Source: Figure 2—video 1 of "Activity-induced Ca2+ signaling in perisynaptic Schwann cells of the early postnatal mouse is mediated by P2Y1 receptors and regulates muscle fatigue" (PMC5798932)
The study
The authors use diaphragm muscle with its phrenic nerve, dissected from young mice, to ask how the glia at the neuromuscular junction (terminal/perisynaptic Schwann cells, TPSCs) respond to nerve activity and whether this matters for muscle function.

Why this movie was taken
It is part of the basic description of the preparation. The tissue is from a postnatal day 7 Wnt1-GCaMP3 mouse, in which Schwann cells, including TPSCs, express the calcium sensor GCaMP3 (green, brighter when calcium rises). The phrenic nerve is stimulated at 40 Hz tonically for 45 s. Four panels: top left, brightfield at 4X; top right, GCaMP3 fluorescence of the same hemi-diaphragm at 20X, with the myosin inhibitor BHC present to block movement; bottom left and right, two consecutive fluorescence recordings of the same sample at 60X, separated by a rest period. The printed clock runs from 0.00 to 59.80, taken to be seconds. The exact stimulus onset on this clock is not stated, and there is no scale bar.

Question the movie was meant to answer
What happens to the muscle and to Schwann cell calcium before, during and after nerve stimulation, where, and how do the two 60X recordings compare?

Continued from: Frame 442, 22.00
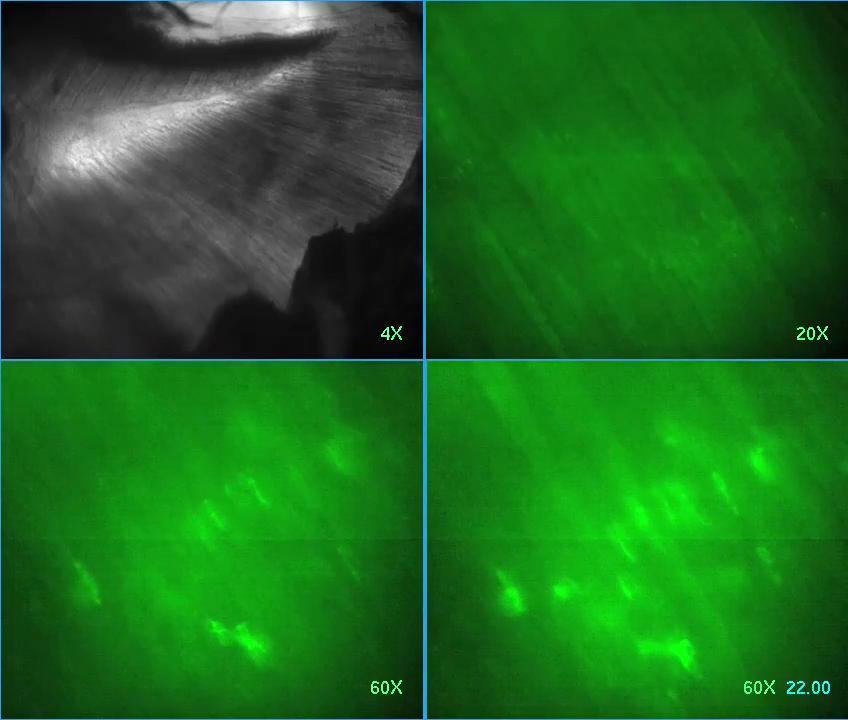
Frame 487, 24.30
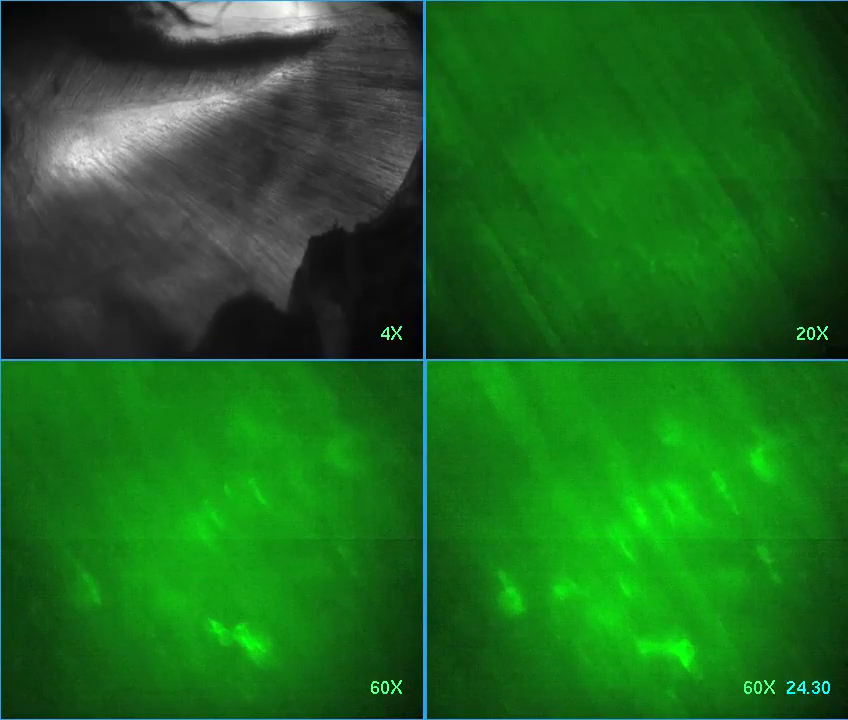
Terminal Schwann cells keep clearing calcium, about 17-18 s into a 45 s train if it began with the first contraction. In the first 60X recording the bright upper cell keeps only about a third of its peak, and the left and central cells thin further. The lower cluster and the rounded cluster opposite it barely change. Both were among the first to respond in both recordings, so their synapses probably drive their glia hardest, or these glia hold larger stores or clear calcium more slowly.

In the second recording the left cell loses about a third of its remaining signal and the left-central cell, which had outlasted its counterpart, about a quarter, while central cells dim slightly. The second response therefore seems to follow a similar decline, only later. The loss is gradual, without flicker or renewed rises, consistent with falling receptor drive or store release being outpaced by pumps. Bleaching may add a little, but cells fade unequally.

At 20X only a few faint points remain. The muscle holds its shortening with only slight creep, so transmission evidently still sustains much of the contraction as the glial signal wanes.

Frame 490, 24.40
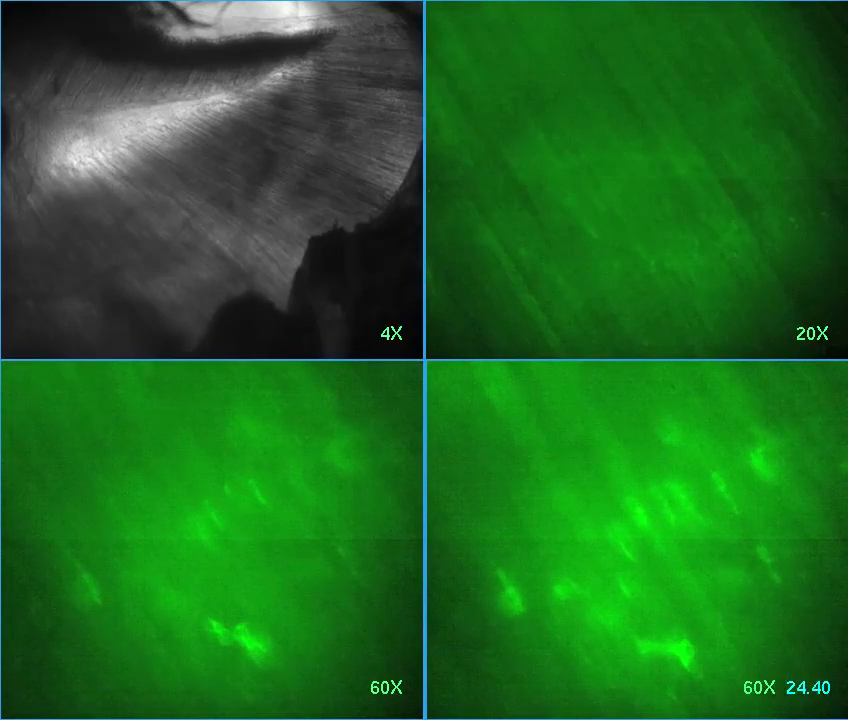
The system did not visibly change over this 0.1 s, in which about four impulses would fit if the train is still running. The same terminal Schwann cells stay lit in both 60X recordings, with the lower cluster still strongest, and any difference in their GCaMP3 signal is no larger than frame-to-frame flicker. No cell switches off, re-ignites or joins in, so the decline seen over the preceding seconds continues too slowly to register here. That fits calcium pumps gradually outpacing a waning store release, and GCaMP3's own slow decay would also smooth over any ripple from single impulses.

The muscle holds its shortened length, with no step like the one at 16.50. Its fibres are therefore probably still being driven at most endplates, although this interval is too short to reveal slow force fade.

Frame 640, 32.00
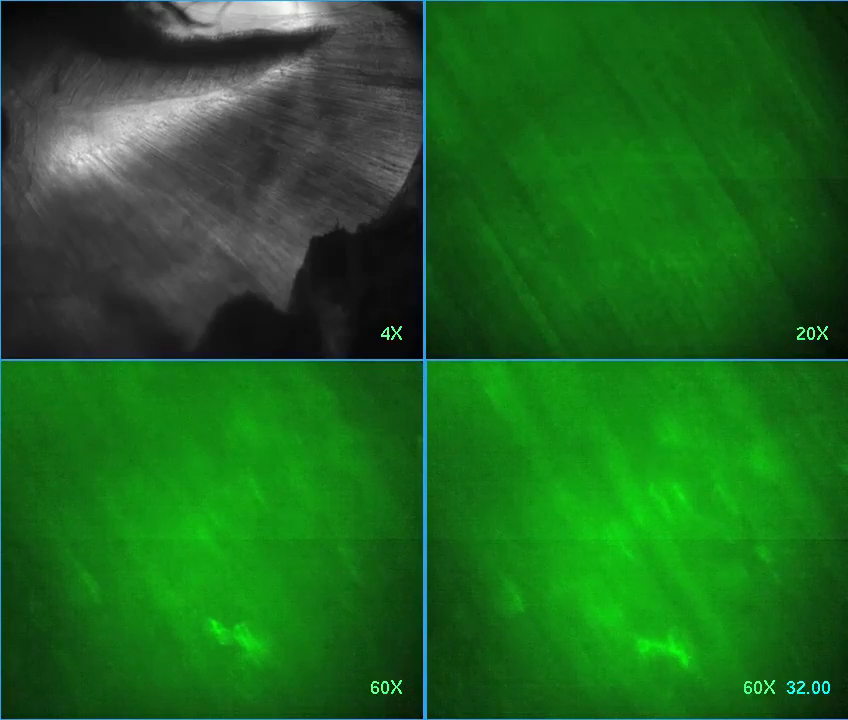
Terminal Schwann cells in the second 60X recording now go through the decline that the first had largely completed, while the train should still be running. The left-central cell sinks into the background by about 28, and the left and bright upper cells dim steadily. The central cells lose their broad glow, leaving narrow streaks along the fibre axis. Pumping probably continues to outpace a waning store release.

The lower cluster stays brightest in both recordings, but it weakens at the same pace in each, losing about a quarter of its signal here. Its stronger drive or slower clearance therefore delays the decline rather than preventing it. The weaker rounded cluster opposite it persists just as well, keeping over half its peak in both recordings. Because the same cells persist both times, part of this probably belongs to the cell or synapse, even though decay timing changed elsewhere.

At 20X almost no points remain. The muscle stays strongly shortened, giving about 1% in another single step at 24.50 and then creeping slightly. Wholesale failure of nerve firing or transmission is therefore an unlikely cause of the glial decline, if the preparations behave alike.

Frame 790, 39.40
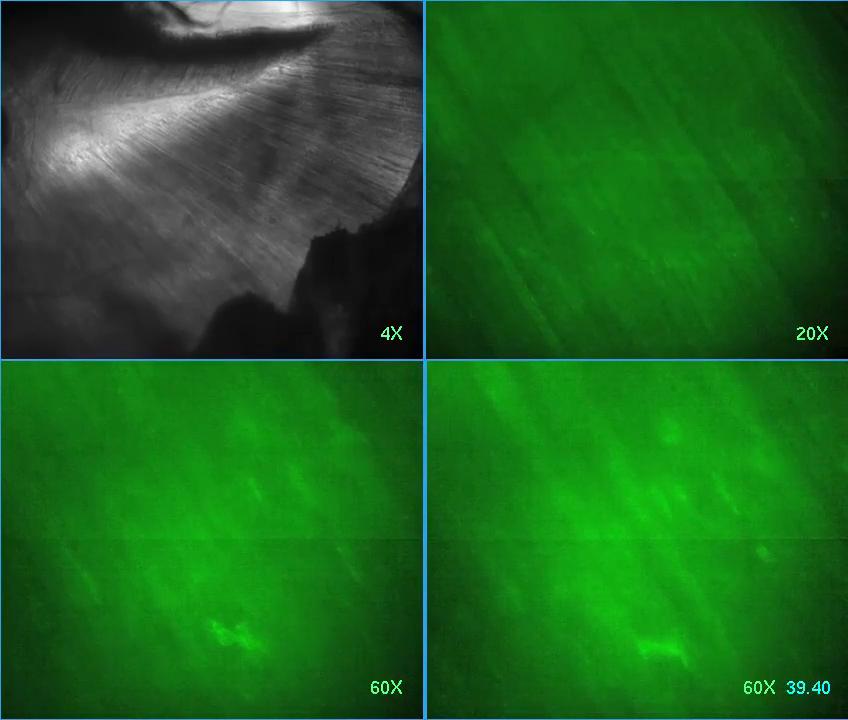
Most terminal Schwann cells approach the end of their calcium response about 33 s after contraction began, with the train presumably still running. In the second 60X recording the left-hand cell is lost in the background by 39.40, the central cells fade further, and the lower cluster shrinks from a branched shape to a narrow bar. The lower cluster also dims in the first recording but remains brightest in both. The rounded cluster opposite it hardly declines in either. Receptor drive and store release are probably now too weak to match pumping in most cells.

One slender central cell in the first recording instead brightens again, by about a third between 32 and 36, before easing back; in the second, the rounded and lower clusters waver upward slightly. The fibre texture in both fields keeps its position and sharpness, so weak renewed release is at least as likely as focus drift. At 20X only isolated points remain, at resting brightness.

The muscle gives slightly, mainly in a small step at 37.10, its pale band and attached dark tissue easing away from the rib-side attachment, but most shortening persists. Force therefore fades slowly, while transmission at many endplates evidently outlasts most of the glial signal.

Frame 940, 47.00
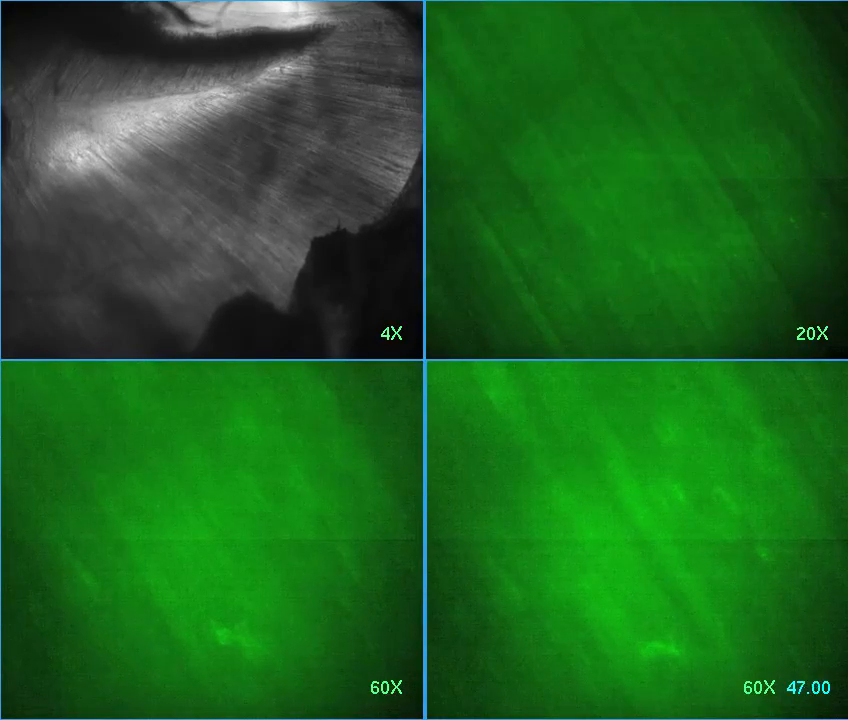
Many terminal Schwann cells are now close to resting calcium, about 40 s after contraction began and probably still a few seconds before the train ends, but a few still hold a raised signal. The lower cluster, among the strongest responders, keeps weakening: it falls to roughly a quarter of its peak or less in both 60X recordings until only short fragments stand out. By contrast, the rounded cluster opposite it keeps about half its peak in both, and a slender central cell still stands above rest. Central streaks in the second recording blur and dim. The response is therefore strongly self-limiting in most cells rather than a readout of every impulse, while some cells keep a low, sustained drive. Receptor desensitisation, partly emptied stores or reduced transmitter and ATP release could each explain the decline.

The central cell that brightened in the first recording eases back over this interval. At 20X the response is over; the few faint points near one edge are as bright as they were at rest.

The muscle stays strongly shortened with little further yielding, so nerve drive probably continues and many endplates still transmit.

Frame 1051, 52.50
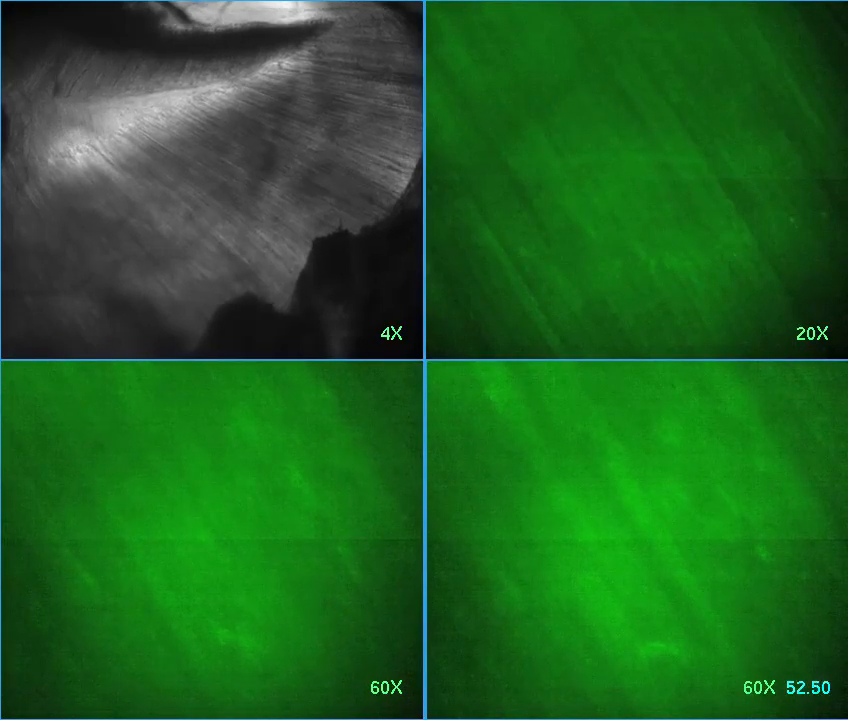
Terminal Schwann cells carry only low residual calcium as the train reaches its expected end. Contraction began between 6.80 and 6.90, so 45 s of stimulation should stop at about 51.8-51.9. The lower cluster thins gradually across this interval in both 60X recordings, leaving faint fragments in the first and a thin arc in the second, whose central spots also dim. The rounded cluster opposite it still keeps about half its peak in the first recording and over two fifths in the second. One slender central cell in the first recording brightens a little once more around 50-52, without any sharpening of the surrounding fibres, so weak renewed release is plausible. No abrupt drop marks the expected end yet. At 20X nothing rises above rest.

The muscle stays mostly shortened but gives by 52.50, its pale band and attached dark tissue easing away from the rib-side attachment from about 52.30. This is probably the start of relaxation, as sarcoplasmic reticulum pumps recover calcium and cross-bridges detach, slowly in immature fibres. It follows the expected end by about half a second, although it is still small enough to be further force fade.

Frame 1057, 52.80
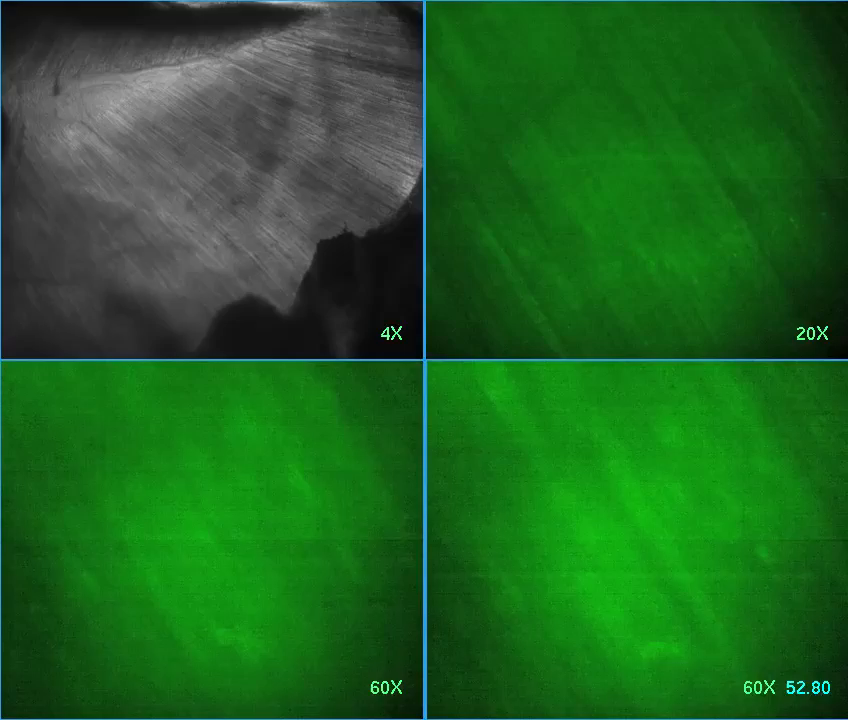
The muscle is now relaxing, almost certainly because the nerve train has stopped. Its fibres lengthen steadily through the 0.3 s: the pale band and attached dark tissue move away from the rib side, covering the clear bath behind them, and the rib margin, relieved of load, recoils outward by a smaller amount. This is far faster than the earlier force fade and involves the whole sheet, so the give at 52.50 was its beginning, about half a second after the estimated end of the train.

Without new action potentials, sarcoplasmic reticulum pumps lower fibre calcium, cross-bridges detach, and stretched tendon, rib attachment and other elastic tissue probably pull the fibres back out. The pale band dims as it spreads, supporting bunched tissue as the source of its brightness. Such prompt release also shows that much of the shortening was still actively maintained by nerve drive.

Terminal Schwann cells show no matching GCaMP3 change beyond flicker. Their residual signal persists unchanged, as expected if glial calcium and the sensor respond more slowly than muscle to the end of firing.

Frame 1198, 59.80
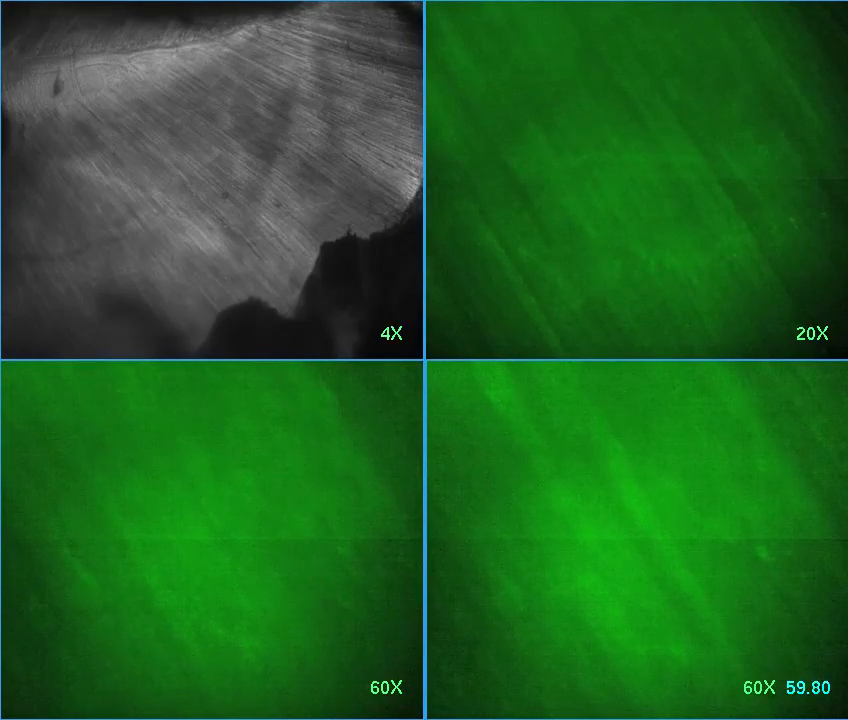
The muscle has relaxed, and the last glial calcium is clearing. Most lengthening was over by 54.00, within about 1.5 s of the first give, followed by a slight creep until about 58, with the striping sharp again. The sheet does not return to its starting length: roughly a quarter of the peak shortening remains, close to its position at 6.90. An isolated hemidiaphragm has no antagonist to stretch it, so incomplete passive re-extension is likely, though slowly detaching cross-bridges after a long tetanus or a shift of the tissue could add to it.

In both 60X recordings the remaining Schwann cell signal holds until about 54-55, then falls several times faster than before in the rounded and lower clusters, and also in the slender and central cells of the first, nearing rest by 58-59. This drop follows the end of nerve firing, and the fibre texture around the cells is unchanged. Low transmitter-driven calcium release therefore probably persisted in these cells to the end of the train, then decayed with the delay expected of glial calcium and GCaMP3.

A rounded spot in the second recording and a few points at 20X persist unchanged, so they probably reflect autofluorescence or resting sensor. No cell re-ignites, so no off-response is visible.

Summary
Phrenic nerve impulses release transmitter at endplates, driving muscle fibres directly and, more slowly, the terminal Schwann cells capping the synapses. At rest (0.00), the fibres lay extended and GCaMP3 showed no bright clusters. The muscle began shortening between 6.80 and 6.90, pulling its rib attachment slightly inward, and was shortest at about 9.20. Schwann cells responded later: from 8.20 in the second 60X recording, about 8.40-8.50 in the first, and at 20X from about 8.70, peaking near 11. They lit up as separate clusters in a band across the fibres, probably the endplate band. A released purine acting on receptors that release stored calcium is the likely mechanism. This movie does not test it, but in the study's other movies P2ry1-mutant diaphragms barely respond to the same train while muscarine still activates their glia.

Schwann cell calcium then fell while the muscle stayed shortened: at 20X from about 12.40, in most first-recording cells by 24, and later in the second. A few cells kept a low signal until about 54-55, then dropped to near rest by 58-59. The muscle gave up about a fifth of its shortening before the train ended, partly in sudden small steps. It relaxed mostly between 52.30 and 54.00 but stayed about a quarter of its peak shortening short of its starting length.

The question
The movie answers this partly. Clearly, the whole sheet contracts during stimulation and relaxes afterward (0.00, 8.40, 59.80), while Schwann cell calcium rises in discrete clusters, peaks early and declines during the train (16.50, 32.00). The two 60X recordings show largely the same responding cells, starting in nearly the same order (8.80, 16.50), so these cells recover during rest. The second response starts 0.1-0.4 s earlier and, in most cells except the lower cluster, fades about 3-7 s later (8.40, 32.00). Its brightest cells saturate, so peak heights cannot be compared.

Less clear are the glial delay, because stimulus onset is unstated and panel alignment is assumed, and cell identity: position and shape suggest terminal Schwann cells, without a synaptic marker. Axonal Schwann cells showed no evident response; in the study's ATP movie they respond to bath ATP but not to this train.

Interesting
1. The lower cluster and the rounded cluster opposite it were among the first to respond and the last to fade in both recordings. Their synapses may release more transmitter, or their glia may hold larger stores or clear calcium slowly. The persistence is clear; its cause is not. Pairing calcium imaging with endplate recordings, then applying agonist directly, would separate these.

2. The second response began earlier and lasted longer in most cells, such as the left-central one. The first train may have primed receptors, stores or release. I am fairly sure of the later decay, which holds below the saturated range, and less of the earlier start. Recorded stimulus triggers, varied rest periods and repeated trains, with focus controlled, would test this.

3. Glial calcium mostly ran down while the muscle stayed shortened, so in a long train it is a poor readout of how long the nerve keeps firing. It is not merely a start signal, though: residual signal dropped after the train, and in the study's movie of shorter trains, 1, 5, 10 and 30 s of stimulation gave half-decays about 5, 10, 13 and 31 s after the rise. Simultaneous glial and muscle calcium imaging, with agonist puffs late in the train, could distinguish receptor desensitisation or store depletion from reduced transmitter release.

